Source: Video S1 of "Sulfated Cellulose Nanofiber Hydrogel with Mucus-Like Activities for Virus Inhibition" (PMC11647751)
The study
The authors make sulfated cellulose nanofibers (SCNF), gel them with calcium into a soft hydrogel modelled on mucus, and test how the fibers and the gel affect infection of cultured cells by viruses, including herpes simplex virus-1 (HSV-1).

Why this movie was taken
It is the Ca2+-SCNF hydrogel condition of a live-cell imaging set; companion movies show cells without hydrogel and cells with a gel of oxidized, non-sulfated nanofibers (Ca2+-OCNF). The text presents the set with a transwell assay: Vero E6 cells grow on the plate bottom, gel is placed in an insert with a porous membrane above them, and virus is added on the gel. The virus is HSV-1 carrying GFP, so infected cells express GFP (green). Single panel, seemingly transmitted light with green overlaid; the whole field has a green cast whose source is not stated. The printed label reads "Ca2+-SCNF, 0 - 72 h"; the caption gives 72 h/15 min, probably one image every 15 min. No scale bar in the frames shown; magnification not stated.

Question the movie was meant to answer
With the hydrogel present, do GFP-positive cells appear over 72 h and, if so, when, where and how many, and does the cell layer change?

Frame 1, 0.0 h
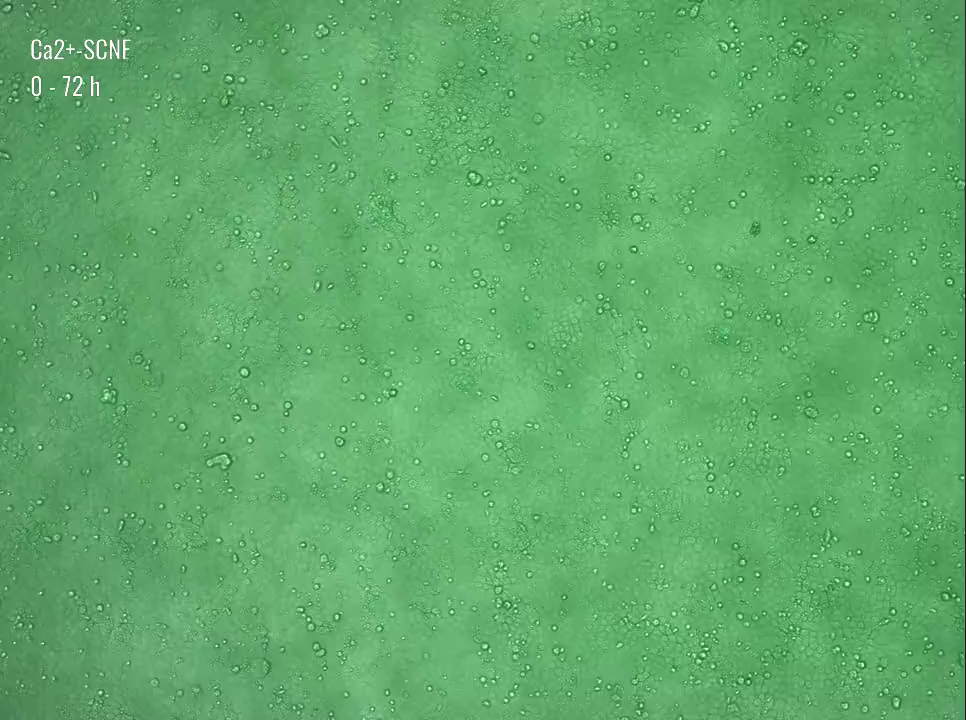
Vero E6 cells, an epithelial line from monkey kidney, form the target layer here, and the experiment asks whether HSV-1 placed on a sulfated gel can get through to them. In other work, HSV-1 first binds heparan sulfate on the cell surface, then engages receptors such as nectin-1, fuses its envelope with a cell membrane and sends its capsid to the nucleus. GFP therefore reports viral gene expression inside a cell, not mere arrival of virus. New virions infect neighbours, and Vero cells cannot make type I interferon to restrain them, so one productive entry usually grows into a spreading focus of rounding, dying cells. The sulfate groups on the fibers probably act as decoys for heparan sulfate, while the gel mesh may also slow diffusion.

At the start, the cells appear to form a nearly continuous sheet, with close-packed cobblestone outlines visible in patches and no obvious bare areas. Many round, refractile bodies dot it, probably loosely attached or dead cells and debris, with perhaps some dividing cells. No clear infected focus stands out from the diffuse background. A few granular clusters carry a faint local signal, more likely autofluorescent dying material than reporter, since new GFP normally takes hours to accumulate.

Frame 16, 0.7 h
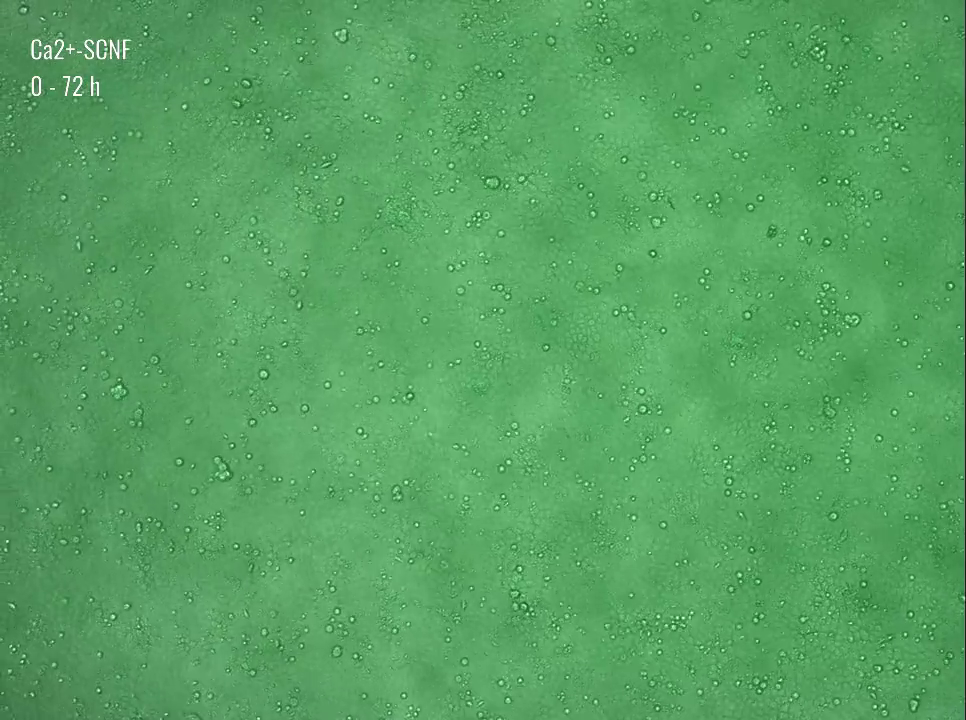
The Vero E6 sheet shows no sign of infection yet, as expected at 45 minutes whether or not the gel is holding virus back. In other work, HSV-1 that reaches cells directly can enter within this time, but transcription, translation and GFP maturation take several more hours. Here virions must also cross the gel and the insert membrane, so the lack of reporter says nothing yet about protection.

The same cobblestone patches persist with their outlines intact, and no new gaps open. Some round bodies shift or regroup against the sheet while many keep their places, which suggests a mix of loosely settled and attached cells or debris. The faint granular clusters do not brighten, and one to the right of centre is harder to make out, which favours autofluorescent material over accumulating GFP.

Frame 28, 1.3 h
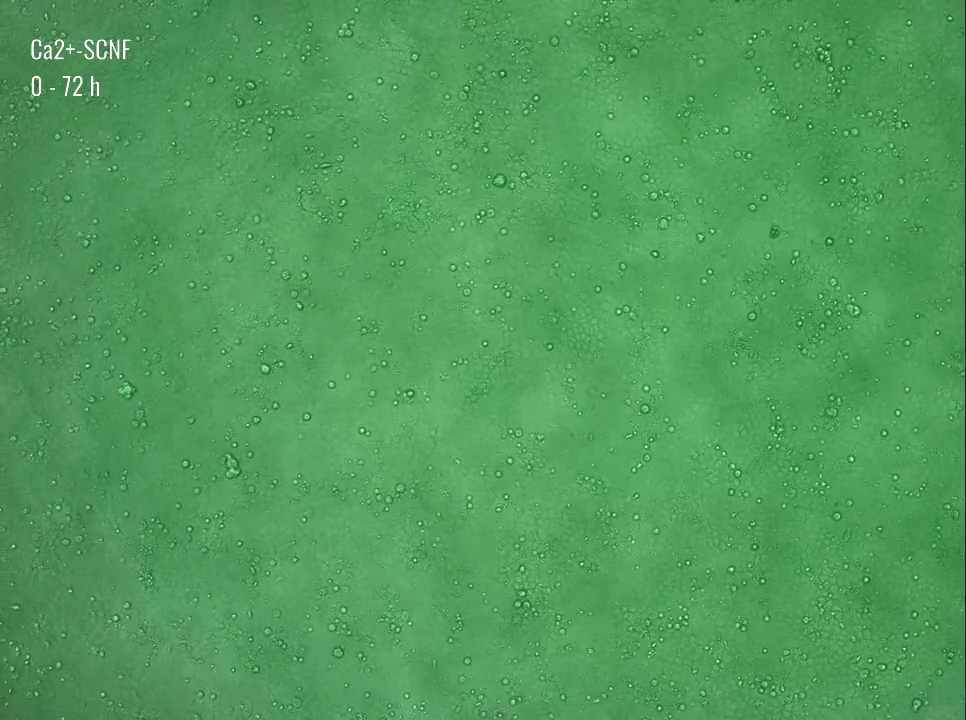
The Vero E6 layer still shows no sign of infection at about 1.3 h: the cobblestone patches keep their outlines, no gaps open, and no cell develops a signal that clearly stands out from the background. This is still too early to credit the gel. Any virus that had already crossed it and entered a cell would probably be at the stage of delivering its genome to the nucleus or starting its first transcription, neither of which this reporter can show.

Most round bodies now hold their positions relative to the sheet, so they have probably settled on it. A few multi-lobed clumps on the left side do change outline and shift slightly against their neighbours, which could be loose aggregates tumbling or cells in them blebbing or rearranging. One of these clumps looks slightly brighter, but its changing shape and focus could explain that, so it is weak evidence for GFP.

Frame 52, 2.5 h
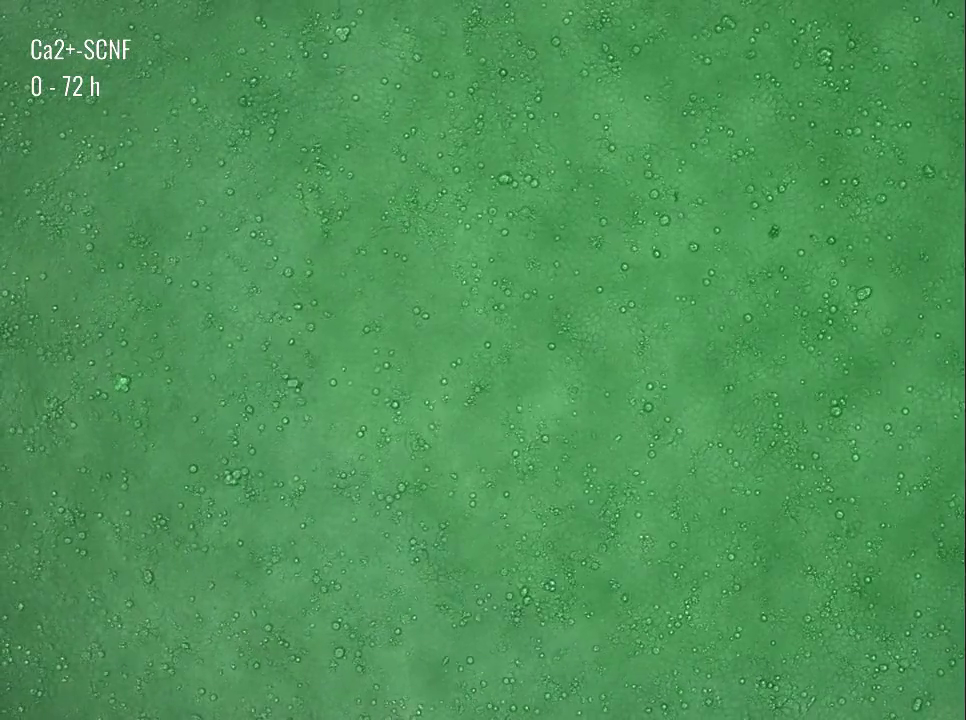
The Vero E6 layer still shows no infected focus at about 2.5 h. No cell in the sheet gains a distinct GFP signal, and no rounding or gaps spread through it. Virus reaching a cell early could by now be transcribing its first genes, but visible reporter would probably still lag, so this silence does not yet distinguish a blocking gel from the normal delay.

The sheet remains continuous where it can be resolved, and its cobblestone outlines are somewhat easier to see toward the right, through tighter cell contacts or just a small focus change. Many round bodies stay put, but some clumps drift and rearrange: one on the left loosens into a flatter cluster, and a large body at upper right shifts and elongates, as loosely held dead cells or debris would. The bright clump near the left edge becomes more compact and stands out more, but it was bright already, so autofluorescence remains likelier than new GFP.

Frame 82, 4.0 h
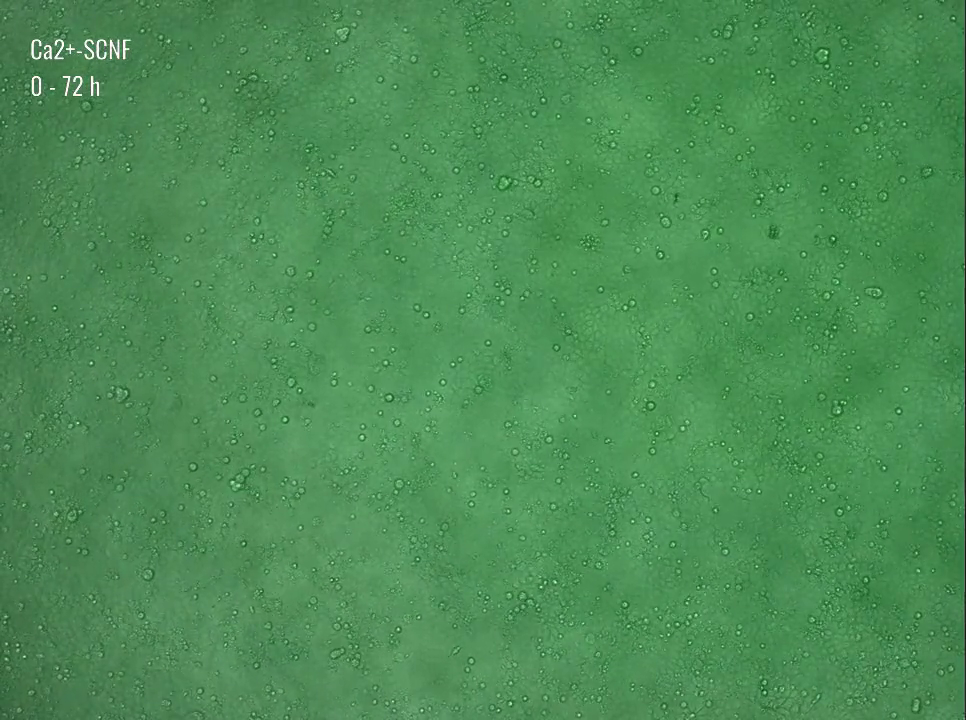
The Vero E6 layer remains without a detectable infected focus at 4 h. No cell gains a reporter signal that stands out and lasts, and no cluster of cells rounds up or pulls away from its neighbours. In other work, GFP from HSV-1 that enters cells directly may begin to show at about this age or a few hours later, depending on its promoter, and crossing the gel and membrane would add delay. The silence is therefore still not evidence of protection.

The bright clump near the left edge has dimmed while keeping its place and changing shape, which argues against accumulating GFP, a stable protein; its earlier brightness was more likely refraction or autofluorescence. Cobblestone outlines become clearer across the centre and right, so the sheet there is intact, though a slight focus change could explain the gain. Above it, a clump near the upper right rounds into a more compact body and others shift, probably loose dead cells or aggregates rearranging.

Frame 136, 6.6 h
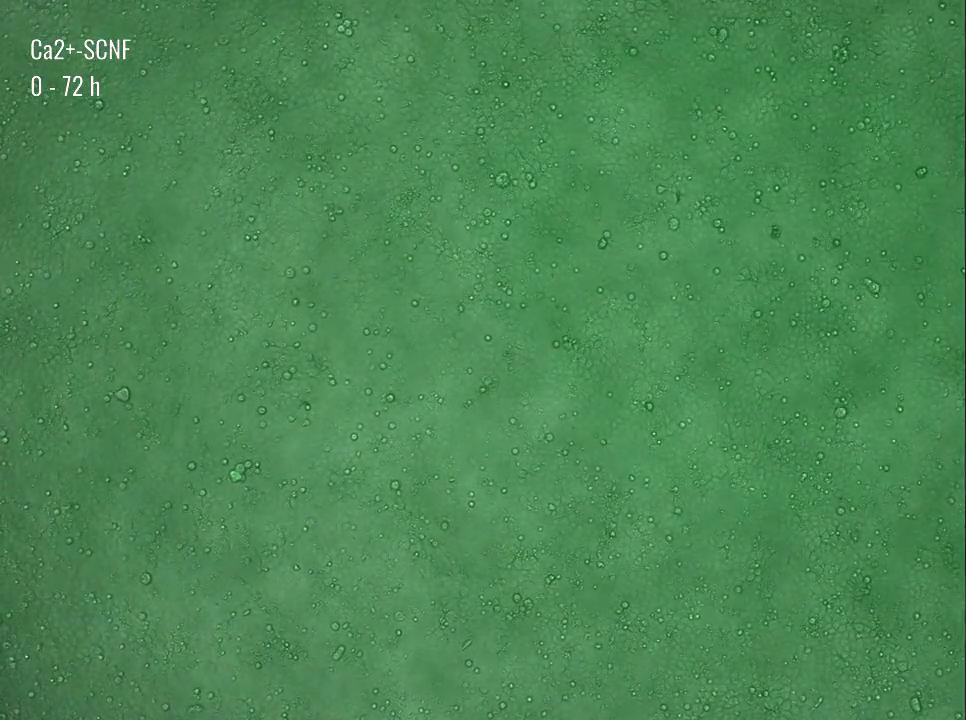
The Vero E6 sheet still has no spreading infected focus at 6.6 h, but one clump in the lower left now gives the first signal worth following. From about 5.3 h a small part of it brightens against its neighbours and stays brighter to the end of the interval, which is more than flicker. The timing would suit early GFP from HSV-1 that reached a cell quickly. However, the signal sits in a rounded, lobed clump whose parts keep rearranging, so autofluorescence from dying cells or a change in focus remains at least as likely. Continued brightening, then signal in adjoining cells, would support infection.

Elsewhere the cobblestone outlines persist in the centre and right, with no local rounding or gaps. A clump farther left compacts into a smoother body, and others near the upper edge shift or break up, probably loosely held cells or debris. By now, infection of directly exposed cells might be showing, so the scarcity of signal is compatible with delayed or blocked virus but cannot yet prove it.

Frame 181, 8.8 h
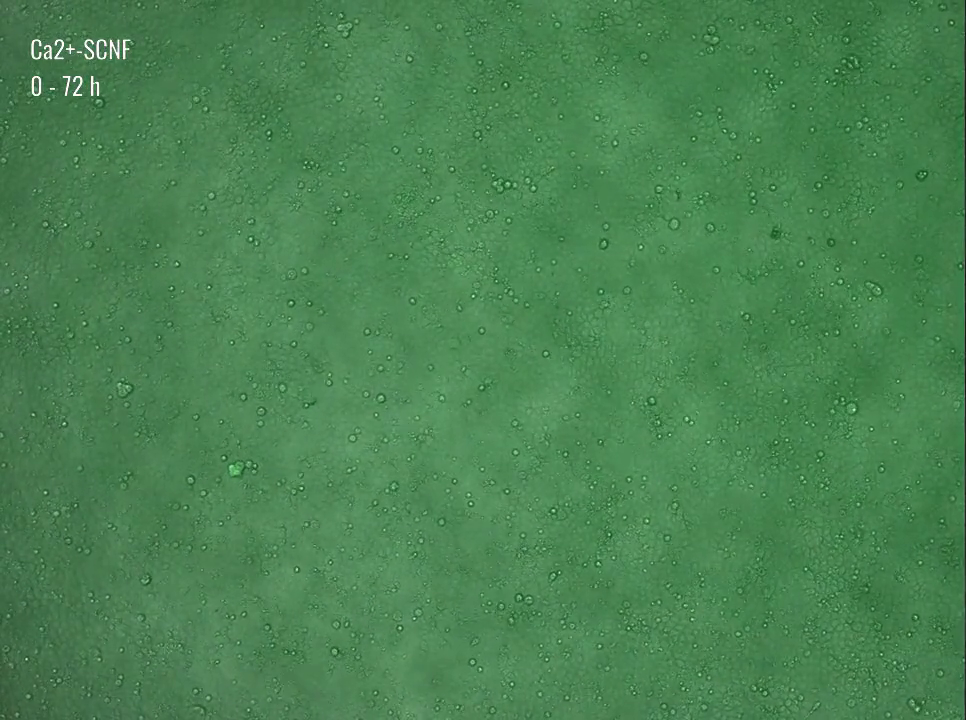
The lower-left clump now looks more like a true GFP-positive site: its signal persists and strengthens from 6.6 to 8.8 h, filling more of a compact, lobed body instead of one small part. A rise sustained since about 5.3 h fits viral gene expression and accumulation of stable GFP better than flicker or refraction, so I now favour early HSV-1 infection of one or a few cells there. Increasing autofluorescence in dying cells remains possible, because the clump is rounded and its parts still rearrange.

If it is infection, at least some virus reached cells early, but it has not visibly spread. The surrounding Vero E6 cells show no reporter or local rounding, as expected before a first round of progeny has infected neighbours and made GFP there. Elsewhere the cobblestone sheet stays intact, while a rounded clump above the centre breaks into smaller bodies, probably loose dead cells coming apart.

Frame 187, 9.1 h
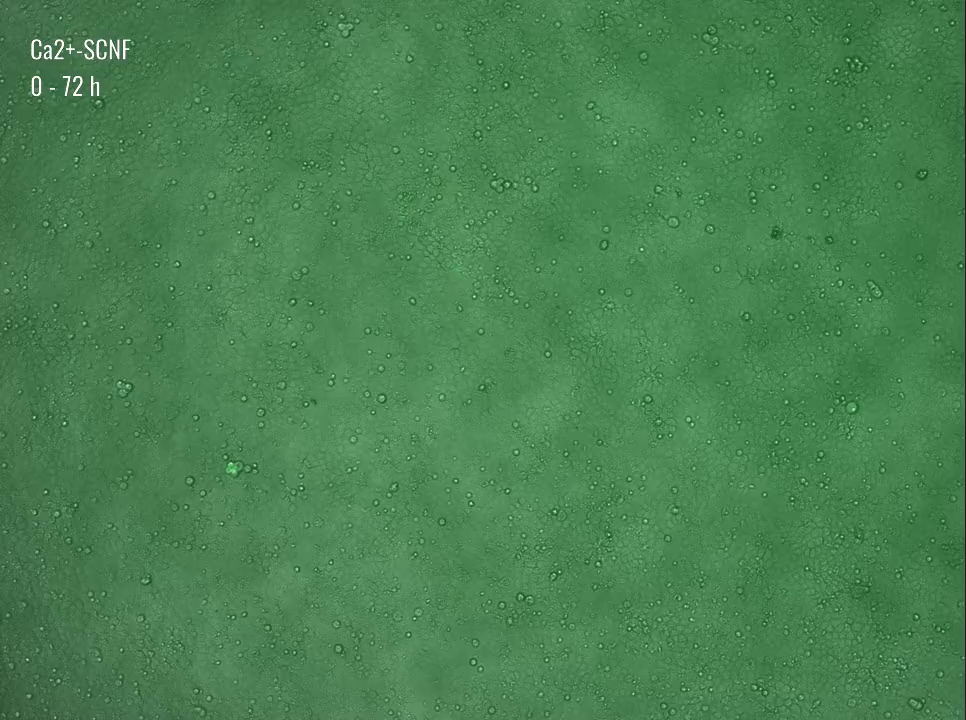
The lower-left clump remains the strongest GFP candidate over this step of about 15 minutes, and a second, very faint one can now be seen near the centre. The clump's signal is at its highest so far but is gathered into a few bright lobes of a more irregular body. That could be an infected cell rounding and blebbing while it holds its GFP, or a dying autofluorescent cell breaking up, so infection stays favoured but unproven. Near the centre, a weak, flat smear of signal lies within the sheet where no round body sits. It barely exceeds the background, so it may be either the first reporter in an attached Vero E6 cell or chance. Cells beside the lower-left clump show no reporter.

Cobblestone outlines sharpen over much of the field at once, which points to a focus change rather than new junctions. They show the sheet still closed, and right of centre some cell borders converge in a rosette-like pattern. In other epithelia, such rosettes can form where neighbours close around a departing cell, but no extrusion is visible here. The lobed clump farther left also loosens slightly, without gaining comparable signal.

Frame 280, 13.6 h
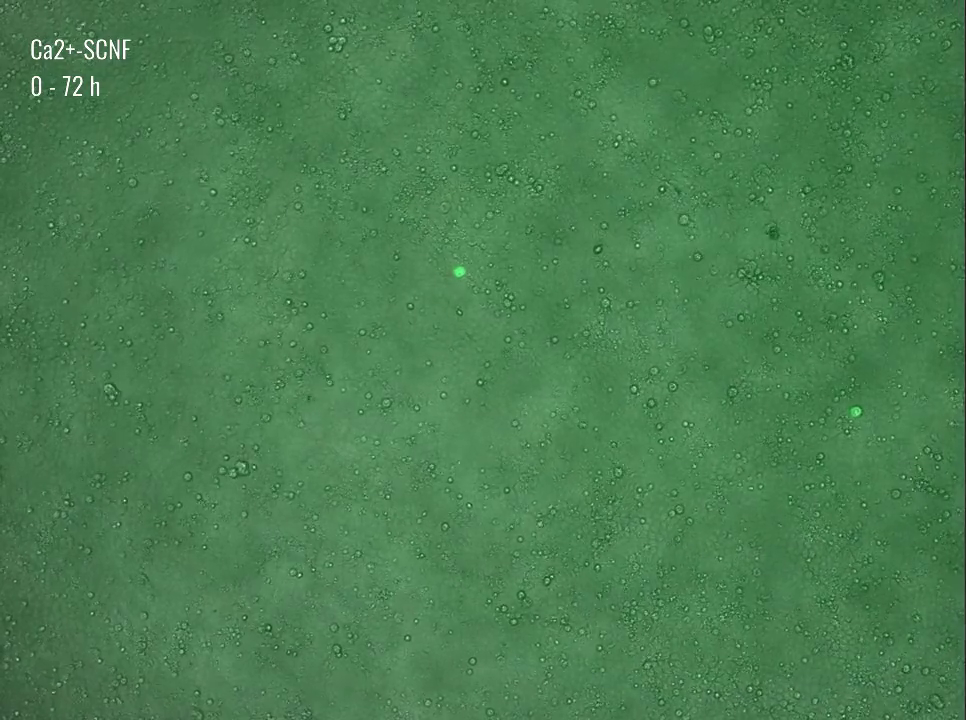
Two widely separated Vero E6 cells now steadily accumulate GFP, the strongest evidence so far that some HSV-1 has reached and infected cells despite the gel. Near the centre, the faint flat smear becomes definite at about 9.7 to 10 h, then strengthens several-fold into a compact bright cell. Toward the right, an already rounded, slightly bright cell brightens from about 9.4 h while barely moving. Their distance apart suggests separate entries, probably several hours earlier, and neither has GFP-positive neighbours yet.

The lower-left clump loses its signal between 9.1 and 9.7 h, just as its bright body breaks into separate lobes that stay in place. A steady rise over about four hours followed by loss within half an hour is what a GFP-expressing cell would show if its membrane ruptured. Autofluorescent dying material would be less likely to climb so steadily, although a bright part detaching cannot be excluded. The clump was therefore probably a short-lived infected cell, already rounded and loosely attached.

Cobblestone outlines fade and small refractile bodies become more prominent, perhaps through focus or early blebbing. In one patch upper right of centre, bodies cluster where borders converged, possibly cells being extruded, but without GFP. No gaps open.

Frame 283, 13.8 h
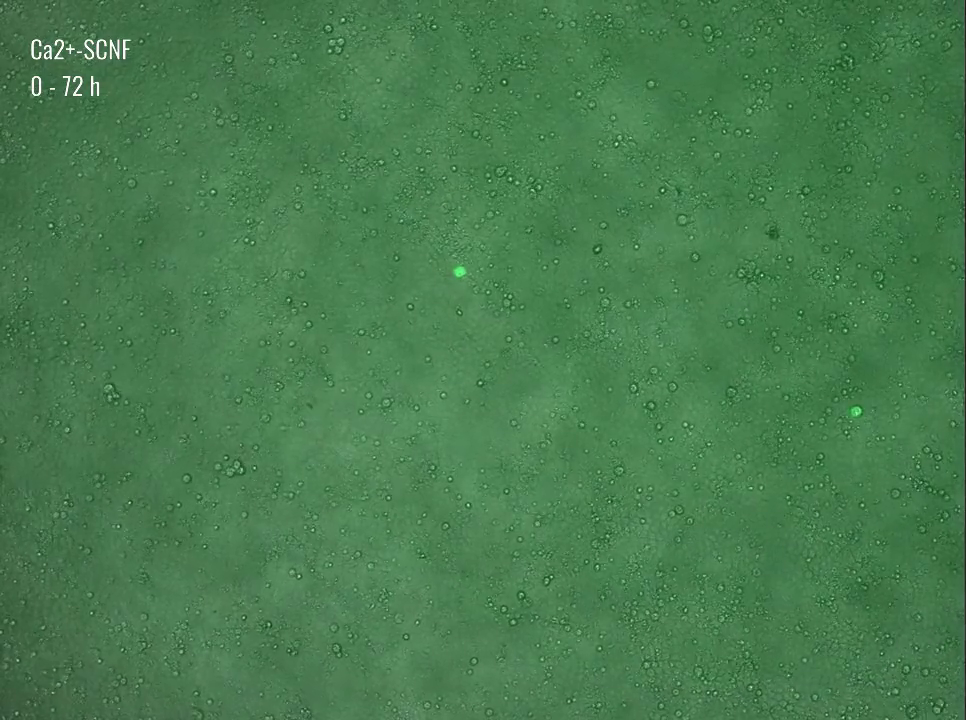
The two GFP-positive Vero E6 cells hold both their signal and their positions over this step of about 15 minutes, and no neighbour of either has switched on the reporter. That steadiness fits intact cells retaining stable GFP and argues against flicker or drifting debris. It says nothing yet about spread: in other work HSV-1 needs many hours to make progeny, infect adjoining cells and express genes there, so a gap around the first positive cells is still expected.

The lower-left clump, which had lost its signal, now separates into distinct rounded bodies, and the clump farther left also changes its lobes. Both stay without GFP, which fits loosely joined dying cells or aggregates better than an active infection. The group of bodies upper right of centre keeps its place, with no visible cell loss or gap in the sheet around it.

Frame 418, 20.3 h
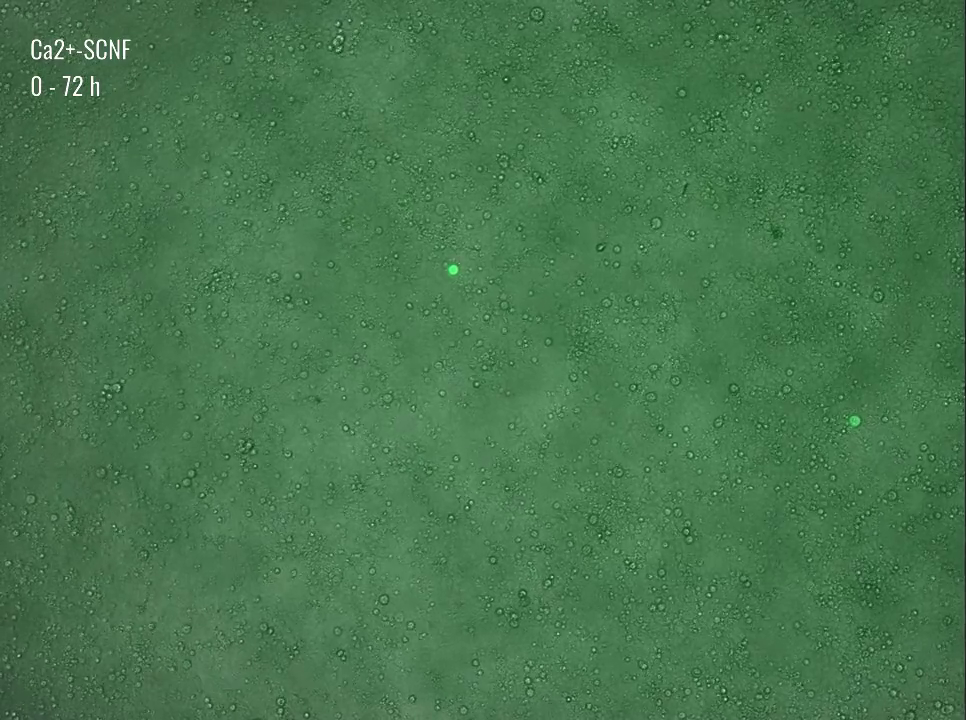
The two infected Vero E6 cells keep their GFP over these six and a half hours, but no neighbour switches on the reporter and no third positive cell appears. The central cell changes from a slightly angular outline to a smooth, bright sphere within about the first hour or two, then stays that way. This fits the rounding HSV-1 causes as it disrupts the cytoskeleton and adhesions, and the retained GFP suggests its membrane is still intact. The right-hand cell also becomes more evenly round and slips slightly past nearby bodies, so it is probably loosely attached.

About ten hours after the first GFP, the lack of positive neighbours is informative. In the companion movie without gel, cells that first show GFP at about 7 to 9 h have become small clusters of positive cells by 16 to 20 h. Local spread is therefore late or failing here. Few infectious progeny, capture of progeny by fibers, poor contact between rounded cells and the sheet, or abortive infection could each explain it; single cells are known to differ widely in how much virus they make (PMC6570482).

The lower-left clump contracts into a granular mass without GFP, as the remains of dead cells would. No gaps open in the sheet, though its cell borders remain hard to resolve.

